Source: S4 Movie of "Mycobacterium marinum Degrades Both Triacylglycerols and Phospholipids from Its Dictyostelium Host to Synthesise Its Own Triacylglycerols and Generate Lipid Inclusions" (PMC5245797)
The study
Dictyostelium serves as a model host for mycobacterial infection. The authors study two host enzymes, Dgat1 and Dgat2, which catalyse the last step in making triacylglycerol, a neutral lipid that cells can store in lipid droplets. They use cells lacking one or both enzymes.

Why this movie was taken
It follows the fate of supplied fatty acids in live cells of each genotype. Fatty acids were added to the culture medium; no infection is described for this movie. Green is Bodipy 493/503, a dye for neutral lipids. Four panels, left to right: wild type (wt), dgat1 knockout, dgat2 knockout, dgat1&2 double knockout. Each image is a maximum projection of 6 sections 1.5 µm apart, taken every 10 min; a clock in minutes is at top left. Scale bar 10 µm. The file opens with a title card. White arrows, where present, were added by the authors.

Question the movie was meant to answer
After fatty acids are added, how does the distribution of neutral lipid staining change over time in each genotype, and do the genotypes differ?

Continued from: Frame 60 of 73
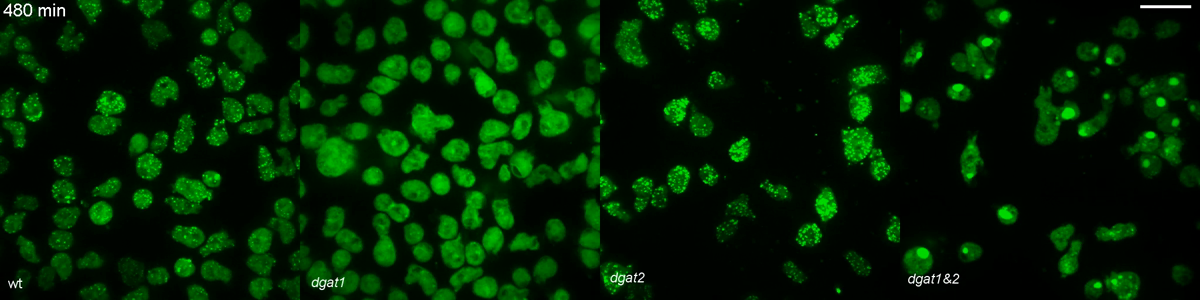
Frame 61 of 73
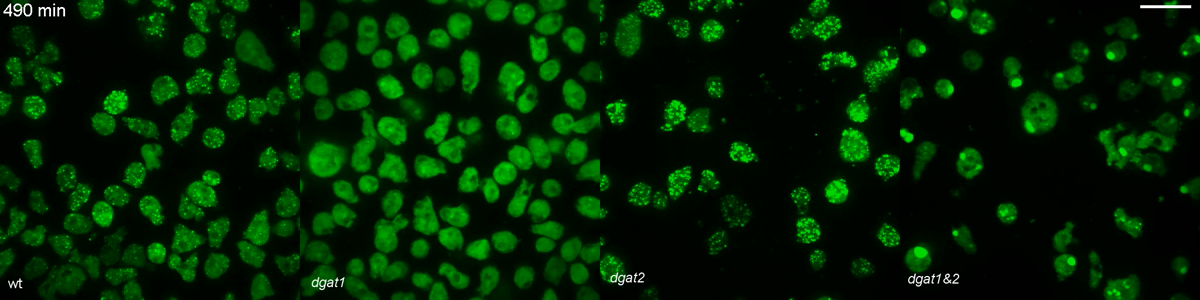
Lipid stores stay level from 480 to 490 min: wild-type and *dgat2* cells keep their separate puncta, and *dgat1* cells crawl with diffuse dye.

The thin-walled dark space at one *dgat1* cell's edge can no longer be identified. Its loss fits a macropinocytic cup that closed or collapsed, or a contractile vacuole that emptied, since both can act within minutes. Another *dgat1* cell has a dark compartment just behind two pointed projections, where a newly internalised macropinosome would be expected, but its formation was not seen. A rounded cell has two bright dots near a dark compartment, still far short of a store.

In the double knockout, the elongated cell has probably rounded up. It shows three dark compartments, either vacuoles or multiple nuclei, and one dominant, oblong body about 2 µm long and 1 µm wide pressed against its margin. This cell therefore still carries a deposit, which makes it likelier that the body in the side lobe at 480 min was its own. The narrow shape against the rounded cell edge again fits a soft mass that yields to cell form, though a tilted view is possible.

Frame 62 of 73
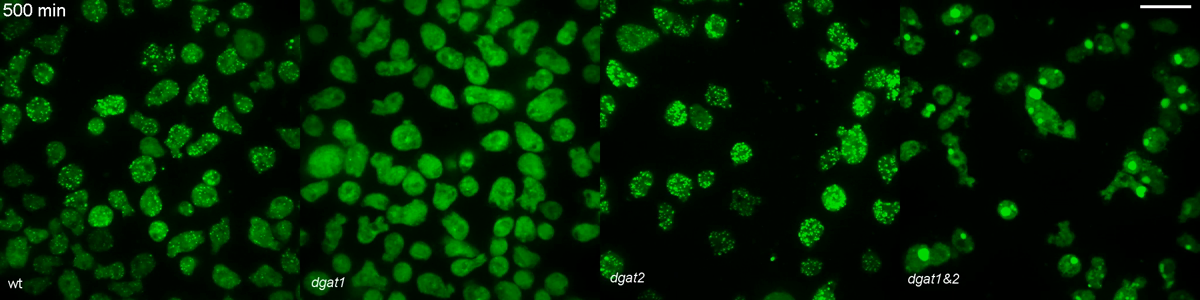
Lipid stores hold level from 490 to 500 min: wild-type and *dgat2* cells keep separate puncta, with no clear gain or loss. *dgat1* cells remain diffuse, and the two bright dots beside a dark compartment can no longer be identified, so they give no sign of a store starting to build. One *dgat1* cell is elongated with a shallow waist. This could be early cleavage, but two touching cells or a stretched crawling cell are equally possible.

In the double knockout, the large round cell has probably stretched out. Its oblong marginal body of 490 min is now probably the large, compact body at one end, with two smaller ones along the same side. A single deposit seen edge-on and then face-on would explain the change in apparent size, although a smaller cell pressed against that end could have supplied it. The smaller bodies may have been hidden earlier or split from the main one; ten-minute sampling cannot separate these. New synthesis of so large a body within ten minutes is less likely.

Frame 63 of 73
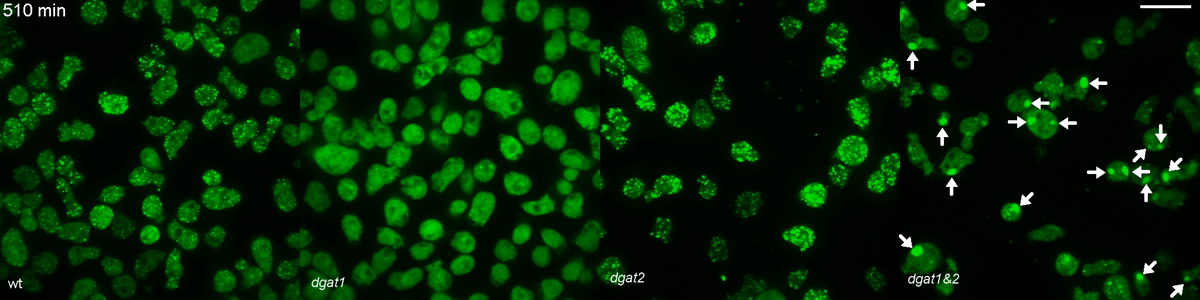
Lipid stores stay level from 500 to 510 min: wild-type and *dgat2* cells keep separate puncta, and *dgat1* cells remain diffuse with rare dots. The authors' arrows now appear only on the double knockout, picking out compact bodies, many at cell margins. Bodies like these have been present for hours, so the arrows draw attention to persistent deposits rather than a new event.

The large double-knockout cell has probably rounded up again, with two arrowed bodies on opposite sides and dark spaces between them. It thus ends the recording with deposits retained through many cycles of spreading and rounding. Both look smaller than the one at 500 min, which may reflect viewing angle, a split deposit, or a large body that belonged to a neighbour.

The waisted *dgat1* cell is probably now a broad, ragged cell, still undivided, which weakens the cleavage reading. Another *dgat1* cell bears a tiny dye-rimmed ring at its tip, possibly a macropinocytic cup or a curled projection.

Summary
Dictyostelium takes up fatty acids and can store them as triacylglycerol, with Dgat enzymes adding the final acyl chain. At 0 min, wild-type, *dgat1* and *dgat2* cells showed little concentrated neutral lipid, while many double-knockout cells already held scattered bright puncta. *dgat2* cells gained fine puncta from about 20 min and were well filled by 80 to 140 min. Wild-type cells followed more slowly, with many punctate by 80 min, most by 200 min, and puncta number levelling off only at about 260 to 300 min. These are probably lipid droplets built by Dgat1, which in other work makes most triacylglycerol and also neutral ether lipid (PMC7375469). *dgat1* cells kept diffuse, membrane-like staining with no rise in puncta up to 510 min, so Dgat2 did not visibly replace Dgat1.

In double-knockout cells, the scattered puncta largely gave way from about 10 to 20 min to one or a few compact bodies per cell, roughly 1.3 to 2 µm across and in most cells by 60 min. They lasted to 510 min, when the authors arrowed them. From about 300 min the number of puncta was steady in every genotype. Staining still brightened somewhat, and the brightest *dgat2* puncta reached the display limit, so further filling of droplets or more dye uptake is possible.

Two double-knockout cells also probably died. A rigid, grainy clump stood from 100 to 210 min and was then broken up and apparently eaten by neighbours by 230 min; a dim cell turned into a similar mass at 370 min and was dispersed by about 410 min.

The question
The genotypes clearly differ. Wild-type and *dgat2* cells move the stain from diffuse to many separate puncta, earlier and more densely in *dgat2*: relative to each cell's own background, about 21 against 9 puncta per 100 µm² at 80 min and 32 against 16 at 200 min (frames 20, 32). *dgat1* cells stay diffuse, with about 2 per 100 µm² throughout (frames 39, 51, 57, 63). Double-knockout cells concentrate stain into large bodies (frames 20, 39, 63).

The movie answers the question about distribution clearly, but its cause only partly. Bodipy does not identify the lipid, and there is one field per genotype, no unfed panel and no rescue. A companion movie of cells carrying a perilipin droplet marker supports the wild-type reading: marker puncta rise for about four hours with fatty acids and stay rare without. Brightness between panels should not be read as lipid amount. Ten-minute sampling leaves fusion, release and the fate of individual bodies unresolved.

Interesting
1. Double-knockout bodies change shape with the cell, from compact at 410 min to narrow at 430 min, compact again at 440 min and oblong at 490 min. They may be soft, membrane-rich masses rather than free oil, in line with reports that this mutant makes no triacylglycerol and accumulates membrane lipid in the ER (PMC5612234). Confidence is low to moderate, because rotation or packed bodies could look similar. Electron microscopy, ER and droplet-coat markers, and lipidomics would test this.

2. *dgat1* cells lack the large bodies that form when Dgat2 is also lost. Dgat2 may handle some lipid without making visible droplets. The difference is clear, but this explanation is only moderately likely. Labelled fatty acid tracing and re-expressing active or inactive Dgat2 in the double knockout would test it.

3. *dgat2* cells form puncta sooner and more densely than wild type. Dgat2 may compete with Dgat1 for substrate, or its loss may raise Dgat1 levels. Confidence in the difference is moderate and in the cause low, since uptake or dye loading may differ and other work found no neutral-lipid phenotype in this mutant (PMC7375469). Measuring fatty acid uptake, Dgat1 level and triacylglycerol over time, with Dgat2 rescue, would help.

4. The collapsed cells were seen only in the double knockout, which would fit toxicity of fatty acids that cannot be stored. Confidence is low: there are two cases in one small field, and the other panels were not searched exhaustively. A death dye with and without fatty acids in every genotype would test it. Puncta in cells that ate the remains should not be counted as their own droplets.

